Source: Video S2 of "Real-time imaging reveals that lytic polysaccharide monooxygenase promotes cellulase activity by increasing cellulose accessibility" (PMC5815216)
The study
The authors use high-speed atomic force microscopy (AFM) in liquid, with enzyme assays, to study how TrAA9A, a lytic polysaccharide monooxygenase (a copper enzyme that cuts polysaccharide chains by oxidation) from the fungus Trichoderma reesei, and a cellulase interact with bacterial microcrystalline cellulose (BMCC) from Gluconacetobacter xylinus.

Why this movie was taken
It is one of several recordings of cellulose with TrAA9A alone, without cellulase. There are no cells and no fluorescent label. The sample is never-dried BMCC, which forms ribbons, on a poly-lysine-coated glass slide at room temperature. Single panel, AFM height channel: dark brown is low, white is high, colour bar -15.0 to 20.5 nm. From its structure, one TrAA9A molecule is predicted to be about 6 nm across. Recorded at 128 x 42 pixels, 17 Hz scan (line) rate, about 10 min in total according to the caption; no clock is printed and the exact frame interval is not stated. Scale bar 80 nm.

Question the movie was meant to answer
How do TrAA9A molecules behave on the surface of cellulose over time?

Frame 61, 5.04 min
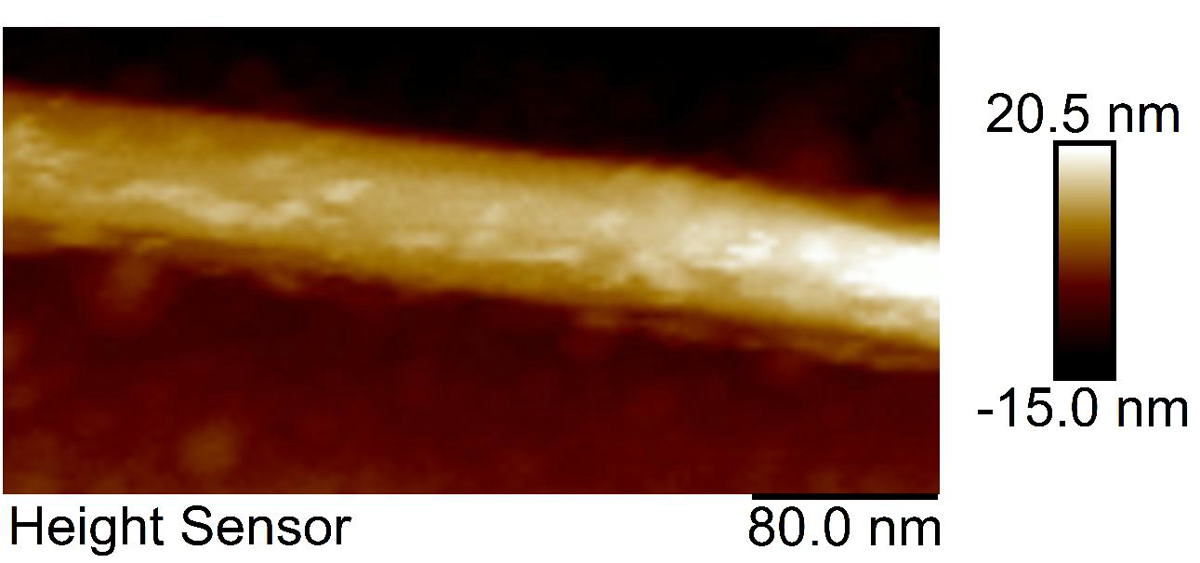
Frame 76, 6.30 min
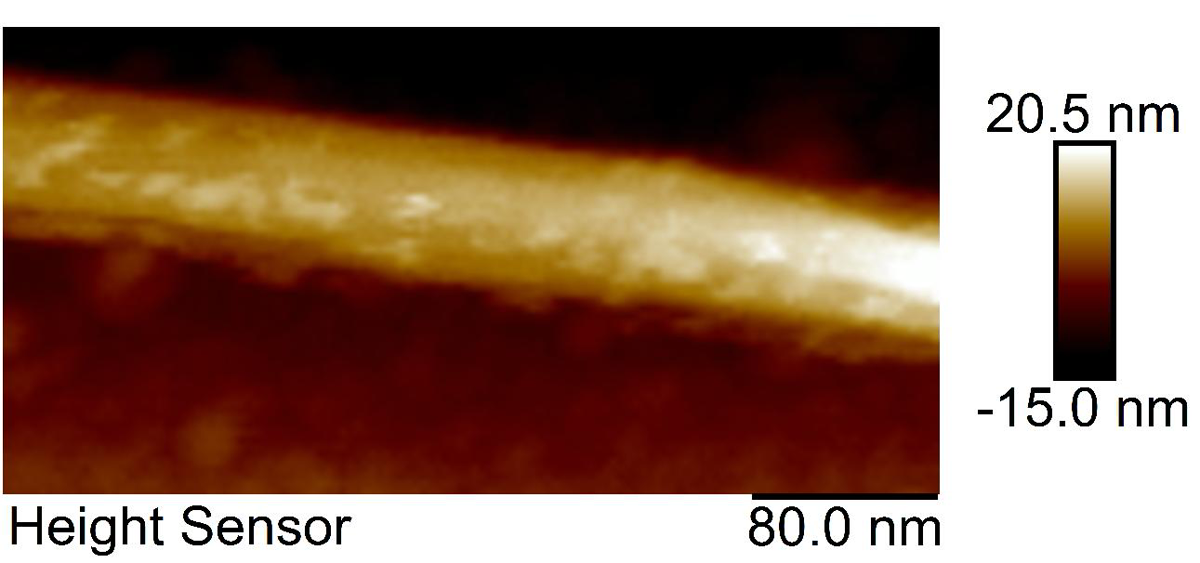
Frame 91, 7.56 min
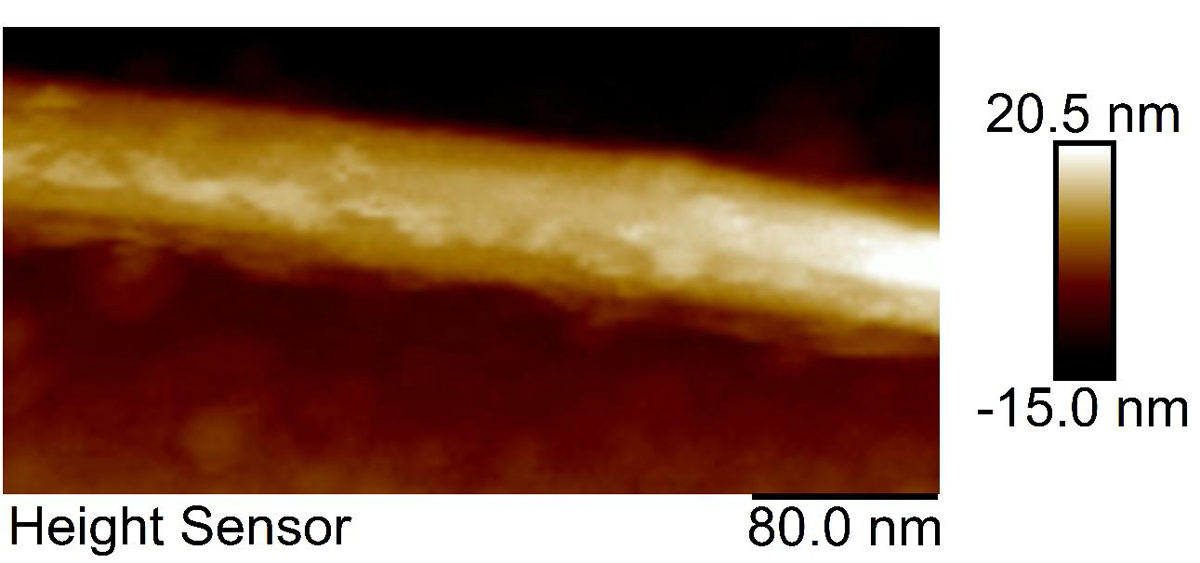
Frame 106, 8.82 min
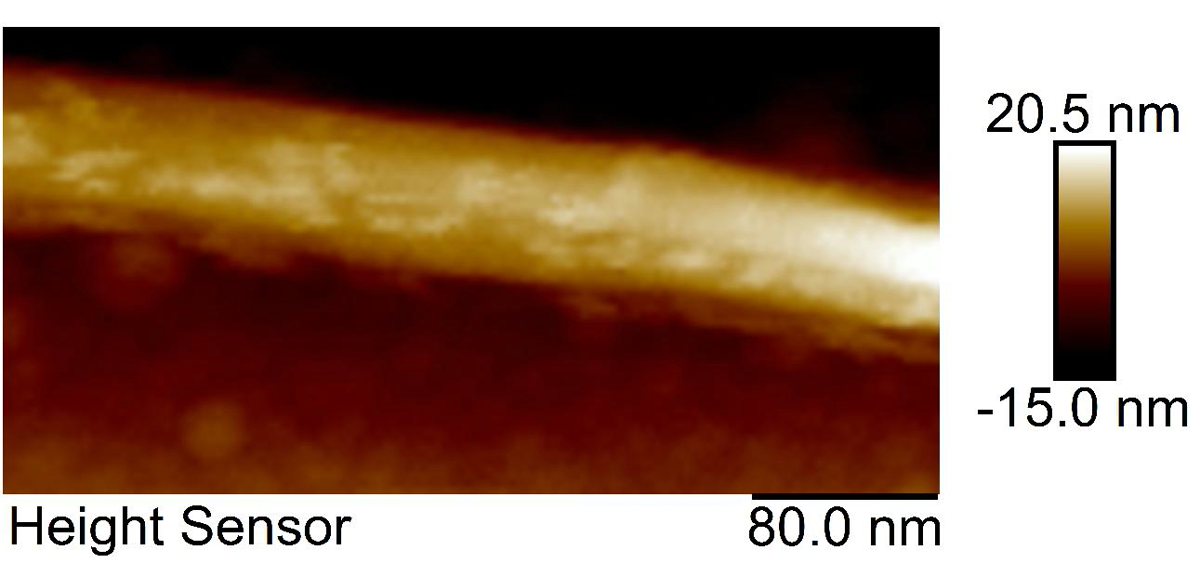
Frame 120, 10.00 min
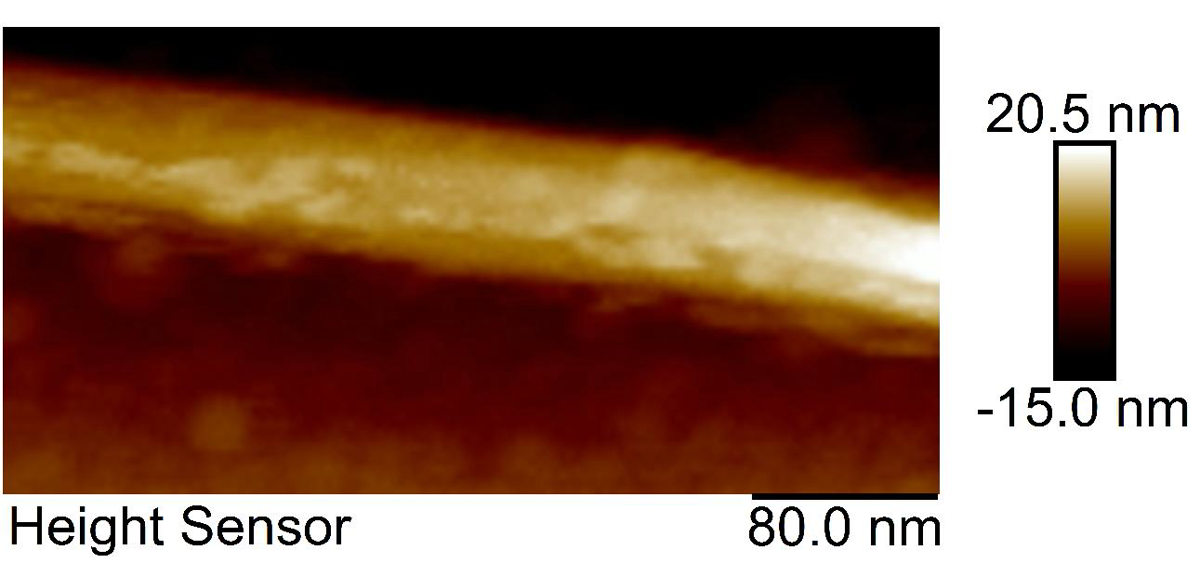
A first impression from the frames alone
One clump seems to walk along the crest, and may not be lost when the notes say it is. The frames show a compact clump of about 15 nm moving some 24 nm along the crest toward the lower end between 6.30 and 7.23 min. It then steps toward the smoother flank and rounds up there by 7.98 min. In the close-up at 8.24 min, a wide scan-line-streaked patch lies roughly 10 nm (by eye) further toward the lower end. The note calls the clump lost at that time, but this patch could be the same clump, smeared and moved. Established: related Neurospora LPMOs were reported to stay put until they detach (PMC5638905), so lateral travel by a cluster would be unexpected. Inference: possible causes are cluster sliding, treadmilling by loss at one side and gain at the other, or tip pushing. The path backtracks in part, so it is not processive like a cellulase.

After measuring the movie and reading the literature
A bump creeps along cellulose, then identity is lost
A bright bump, which could be one enzyme molecule or a few, shifts about 30 nm along a cellulose ribbon in roughly a minute, but its later sideways jump and claimed reappearance cannot be told apart from a different bump arriving, and the source paper already reports this kind of movement.

TrAA9A, a copper enzyme that nicks cellulose, is taken to be the bright bumps on this ribbon. The first reader picked one bump on the rising crest, said it walked towards the low end, and suspected it survived after being called lost. What would settle the cause (retrace data, a rotated scan, an enzyme-free control) is not available, so cause is untested throughout.

The walk is there, as one event in 13 of 13 frames. The bump goes from x=330 nm in frame 76 to 297-300 nm in frames 85-87, with backtracking. A chain as tight and as long arises in 0.03% of random frame orders, though the event was picked by eye. Drift is 1-2 nm. However, its lean to one side is not significant (p=0.08-0.20), so an undirected wander fits, and strict automatic linking held it only for frames 77-84. Persistent bumps are common: 42 long tracks against about 3 in shuffled frames. Far travel is not: 3 of 42. Videos S1 and S5 show the same persistence.

The later story is weaker. At frame 89 the crest bump is gone and a faint one lies about 14 nm away on the smooth flank; measured volume is about zero in four frames before recovering. In 45 of 91 unrelated frames a peak as strong lies that close anyway. The streaked patch in frame 99 is 15-22 nm away, not 10, and a second peak coexists; chance matches are 26-39 of 91. Identity cannot be told.

Tip influence is a serious rival. This bump's steps differ between odd and even frames (p=0.016, 12 steps), it is line-broken in frames 83-84, and a disc in Video S1 is cut along a scan line. Tips can disturb even very tight protein binding. Against simple dragging, 773 ribbon-wide steps have no net direction. Undirected tip agitation, thermal hopping, and detachment with rebinding all remain. 'Clump' is also unproven; at 2.4-3.4 nm high, one tip-broadened molecule could look like this (inference).

The paper already reports intermittent movement along, across and between ribbons, gives a speed, uses this movie as Fig. 2b, and mentions groups moving together. Figs 3, 4 and S3 show other recordings; Fig. S2 would not display. The contrast with immobile Neurospora LPMOs lies between published papers. Low interest: a real wander of an already reported kind, with an unprovable sequel.

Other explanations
1. Tip pushing or dragging (contributes 0.5; sole cause 0.3). FOR: for this bump, steps into odd frames average -5.7 nm and into even frames +1.4 nm, permutation p=0.016 on only 12 steps, as up/down scan dependence could give; line-breaks in 83-84; travel almost along the apparent fast axis; in Video S1 a disc is cut off along a scan line (75-76) and a bump is then seen at the edge (77); HS-AFM tips can break biotin-streptavidin (PMC7496922). AGAINST: 773 linked steps show no net direction (dx -0.03 +/- 0.13 nm) and no clear dx parity bias (+0.12 +/- 0.18 vs -0.20 +/- 0.19). Undirected tip agitation is not excluded.

2. Detach and rebind, or unrelated neighbours linked by eye (0.3 for frames 76-88; 0.6 for 88-89; 0.75 for 98-99). FOR: chance matches of 45/91 and 26-39/91 for the later steps; volume about zero in 89-92; LPMO residence about 1 min. AGAINST for the walk: the chain nulls in a check.

3. Treadmilling cluster (0.05): volume is too noisy to test it; nothing specific supports it.

4. Drift or scan distortion alone (below 0.03): about 1-2 nm.

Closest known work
Nearest: PMC5815216 (source, opened in passages): same movie and same class of motion, including grouped movement. Left as new: only the path of this single bump and the chance rates showing its later identity is unprovable, which is not a biological finding.

PMC5638905 (opened): at least 400 Neurospora LPMO molecules, none moved until desorption, residence about 1 min; mobile and stationary clusters appeared in CBH I + LPMO mixtures. Differs in enzyme, substrate (nanocrystals) and mode (tapping).

PMC7496922 (opened): HS-AFM tip disrupts strongly bound protein; different system, supports the tip rival.

PMC12699106 (opened): fluorescence binding times of TtAA9E, short events about 14 s, consistent with exchange; no lateral tracking in the passages read.

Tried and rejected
Whole-image phase correlation for drift failed on early frames; edge registration used instead. The first linking run printed nothing, rerun as a check. Space-time correlation of the ribbon found no net sideways shift between consecutive frames. Volume is not decisive because the background curves near the ribbon edge. 'Clump' is not secure: a 6-nm protein broadened by the tip and roughly 3-nm native pixels could give this footprint (inference). Speeds depend on an uncertain interval: about 5 s/frame from the caption's 10 min, but 42 or 64 lines at 17 Hz give 2.5-3.8 s. Directed travel was tested by sign-flip and rejected as unproven.

